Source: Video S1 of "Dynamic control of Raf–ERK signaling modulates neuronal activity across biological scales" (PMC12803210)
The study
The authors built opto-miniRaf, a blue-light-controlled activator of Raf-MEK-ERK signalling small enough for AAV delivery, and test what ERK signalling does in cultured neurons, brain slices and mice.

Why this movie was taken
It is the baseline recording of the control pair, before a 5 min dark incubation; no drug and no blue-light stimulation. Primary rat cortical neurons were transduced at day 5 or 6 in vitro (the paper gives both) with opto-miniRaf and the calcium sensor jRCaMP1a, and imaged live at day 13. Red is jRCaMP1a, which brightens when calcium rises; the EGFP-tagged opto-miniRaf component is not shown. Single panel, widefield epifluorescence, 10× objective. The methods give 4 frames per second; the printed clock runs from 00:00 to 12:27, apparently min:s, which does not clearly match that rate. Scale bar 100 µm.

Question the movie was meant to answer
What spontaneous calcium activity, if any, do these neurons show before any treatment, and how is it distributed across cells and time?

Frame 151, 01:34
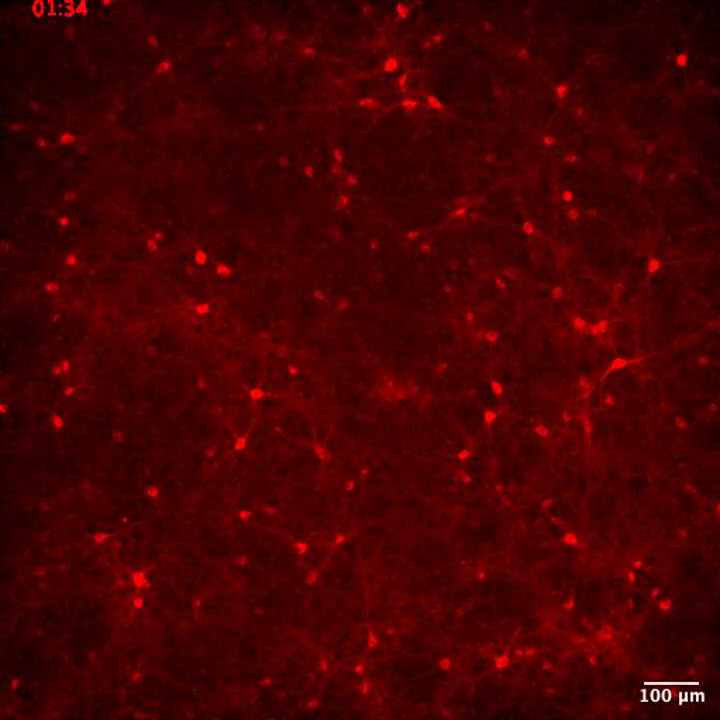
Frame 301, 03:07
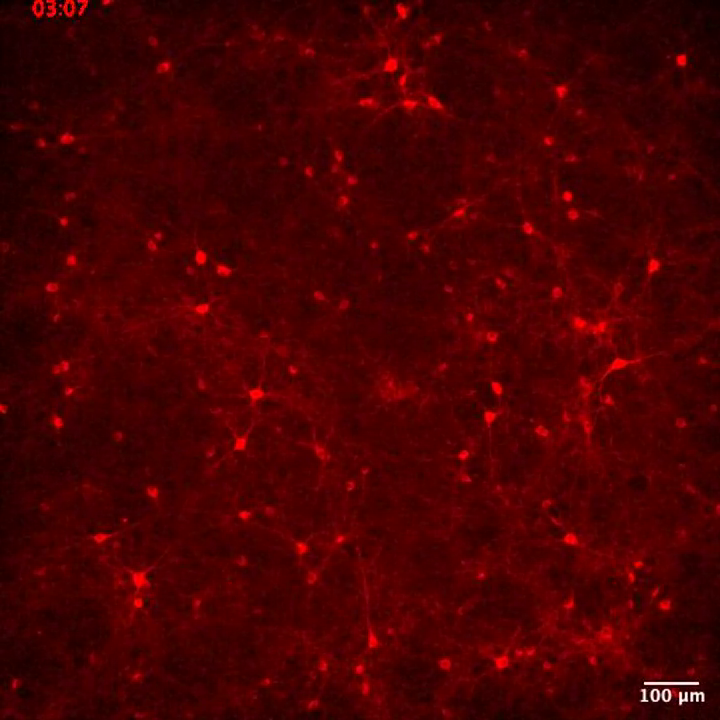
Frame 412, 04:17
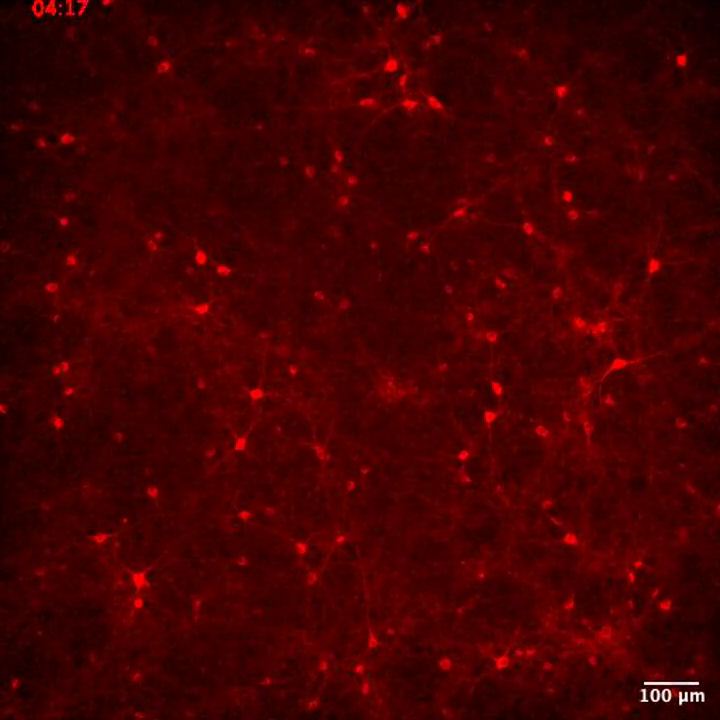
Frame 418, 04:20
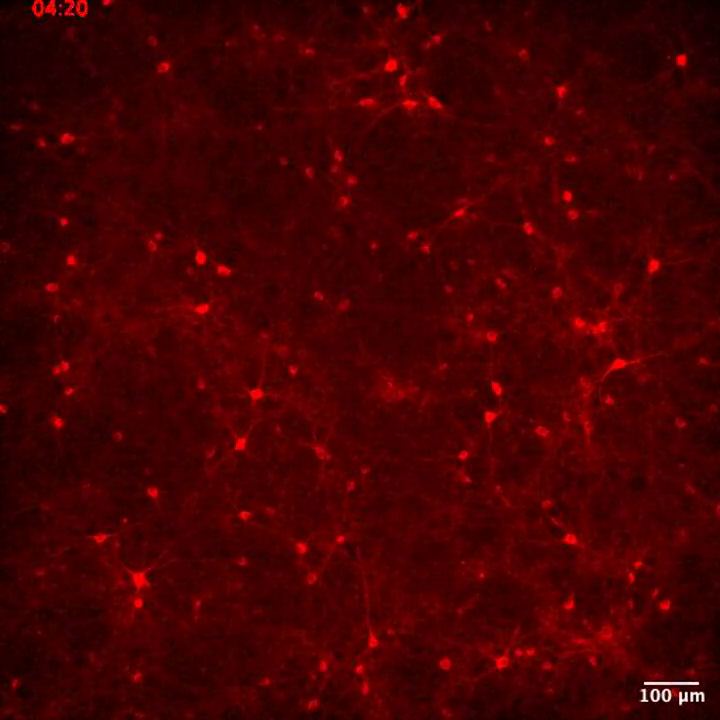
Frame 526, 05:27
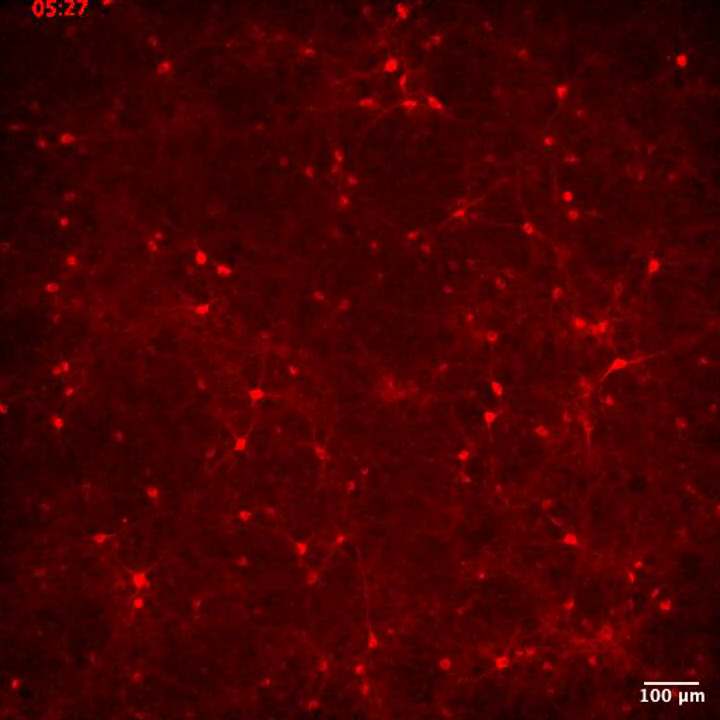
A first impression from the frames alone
The recruited-cell count tracks the typical amplitude closely, so bursts may be one fixed pattern scaled up and down rather than activity spreading to different distances. Frames, from the noted values: a typical rise of about 4% goes with about 16 sites above 10%; 5% with about 30; 8% with 56; 10% with 70; 11% with 86; 13% with 103-109; and 15% with 127. A fixed threshold applied to a single scaled map would give such a monotonic relation, so the counts are not independent evidence of wider spread. Inference: largely the same population may fire a graded number of spikes in each burst, or each site may sample a fixed weight of out-of-focus neuropil signal in widefield. This challenges the reading in my notes that bursts differ mainly in how many cells they reach. Deviations, such as the changing share taken by the long process, would be the real change in participation.

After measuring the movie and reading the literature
Counting bright cells mostly re-measures burst brightness
In six movies of cultured rat neurons, bursts with more sites above a brightness cutoff are mostly bursts in which everything, including cell-free background, brightens more, so the count alone does not show wider spread; the few cells that can be measured separately brighten by degrees, but not in one perfectly fixed pattern.

What could not be tested comes first: no spikes were recorded, every second frame is unavailable, and once the surrounding ring is subtracted only 18 of 223 high-contrast sites in the main movie carry a clear signal of their own. Claims about cells rest on those 18 and on 242 sites in five other movies.

The observation holds. Over 39 shared rises, the number of sites above 10% follows typical amplitude at rho 0.94, and one scaled map plus noise predicts the counts at r=0.99; five other movies agree (rho 0.73-0.98).

These counts say little about spread. Cell-free points cross the cutoff in the same bursts in all six movies, tracking the soma-site fraction at r 0.94-0.97, although the amplitude link is weaker in media-5. A ring around each main site rises by about two-thirds as much as the site. Equally, a simulation with cells switching fully on or off yields as tight a relation. The relation therefore cannot decide between scaling and recruitment.

Ring subtraction gives a better test. In half-size main bursts, 46% of values sit midway, against 59% expected for graded cells with burst-time noise and 16% for on/off cells of variable amplitude; the other movies, and weaker ring subtraction, give the same order. Pure on/off is rejected for separable sites. Pure scaling also falls short: more values lie near zero than it predicts, 54 of 260 sites vary more than noise allows where 13 are expected, and rank-1 share stays below its null in six of six movies. Yet 206 of 260 sites show no such excess, and the misfit shrinks once burst-time noise is included (main null 0.72 to 0.63, observed 0.54). Much of it may be compression or local background, whose residual also grows in bursts.

The long process is a possible independent cell: 10.3 counts at frame 583 where 5.7 was expected, 0.6 at frame 683 where 4.4 was expected, and a misfit above 150 random regions. It was picked by eye, exceeds 4 sd once, and its soma agrees weakly.

Timing remains open in main: bursts fill one decoded frame, so apparent size may partly be sampling phase. Slower bursts in media-7 and -8 still vary 4.5-fold.

The source plots the active-cell fraction per burst but does not separate it from brightness; its own thresholds were not re-tested here. That burst size and participation covary is known from electrode arrays, and shared background is a known optical problem. What remains is a cell-free control for this assay and a limited case for graded, partly independent cells.

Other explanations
(a) On/off recruitment of changing cells: FOR, an on/off simulation over the measured ring signal also gives rho 0.98-0.99 and counts correlating 0.96-0.97 with data, so counts cannot decide; and observed mid-range values fall short of pure grading in all six movies, with more values near zero than grading predicts in all six (main 25% versus 17%). AGAINST, even on/off with variable amplitude predicts 16% mid-range versus 46% seen. Pure on/off ~5%; graded with some dropout ~40%. For the 205 of 223 main high-contrast sites without a clear own signal, untested. 
(b) Ring/neuropil only: AGAINST, rank-1 share after subtraction 0.54-0.73 at somata, 0.14-0.36 at cell-free points. ~5% for the separable sites; not excludable for most main sites. 
(c) Sampling phase: FOR, main bursts last one decoded frame (next/peak 0.03; 1.25 s steps by the clock), so a fixed-size transient could look variable. AGAINST as whole cause, media-7 and -8 keep 0.45 and 0.66 of the peak one decoded frame later yet amplitudes vary 4.5-fold (5th-95th percentile). Not excludable in main. 
(d) Misfit is codec or local background noise: FOR, cell-free residual also grows in bursts (1.47x versus 1.94x at somata in main; 2.17x versus 2.29x in media-8), no extra distance structure. AGAINST as sole cause, 54 of 260 sites exceed that noise. ~35% that it explains most of the misfit. 
(e) Lamp flicker: peak maps are spatially uneven. ~3%.

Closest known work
Nearest: PMC1420316 (opened), rat cortical cultures on electrode arrays: plots total spikes per burst against number of participating electrodes, a relation well preserved through development, and classes bursts as fixed, variable or bimodal in size. Same: size and participation covary in culture bursts. Left as new: the calcium cell-free control showing the optical count is not independent, and the graded-versus-on/off test on separable somata. 
PMC4815764 (opened): variable-amplitude bursts at ~3 weeks, decomposed into recurring sub-populations; several patterns rather than one. 
PMC3426566 (opened): culture calcium imaging, light-scatter artefacts create spurious correlations; aim is connectivity. 
PMC5519560 (opened): in vivo V1, neuropil more reliable than cells, contamination scale ~0.6. 
PMC4534383 (opened): shared gain plus offset in V1 spikes. 
PMC6338468 (opened): striatal microendoscopy, background shared with somata. My first report misdescribed this last entry.

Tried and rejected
Went against or gave no support: residual persistence to the next frame, no better than the shared-baseline quiet control in main (0.31 versus 0.40); residual correlation by distance, no extra in bursts; second component in main within null range (0.126 versus maximum 0.202), though above null maximum in media-3, -7, -8; long-process versus its soma residual only 0.14, near versus far process 0.48; strong-burst leave-one-out ratio sd 0.60 in main against noise ~0.23, against a fixed pattern; long process exceeds 3 sd in 5 of 39 bursts but 4 sd in only 1, and was picked by eye; media-5 cell-free rho only 0.58. Could not be run: undecoded intermediate frames (viewer returns the nearest decoded frame); spike recording; soma-targeted or confocal imaging.

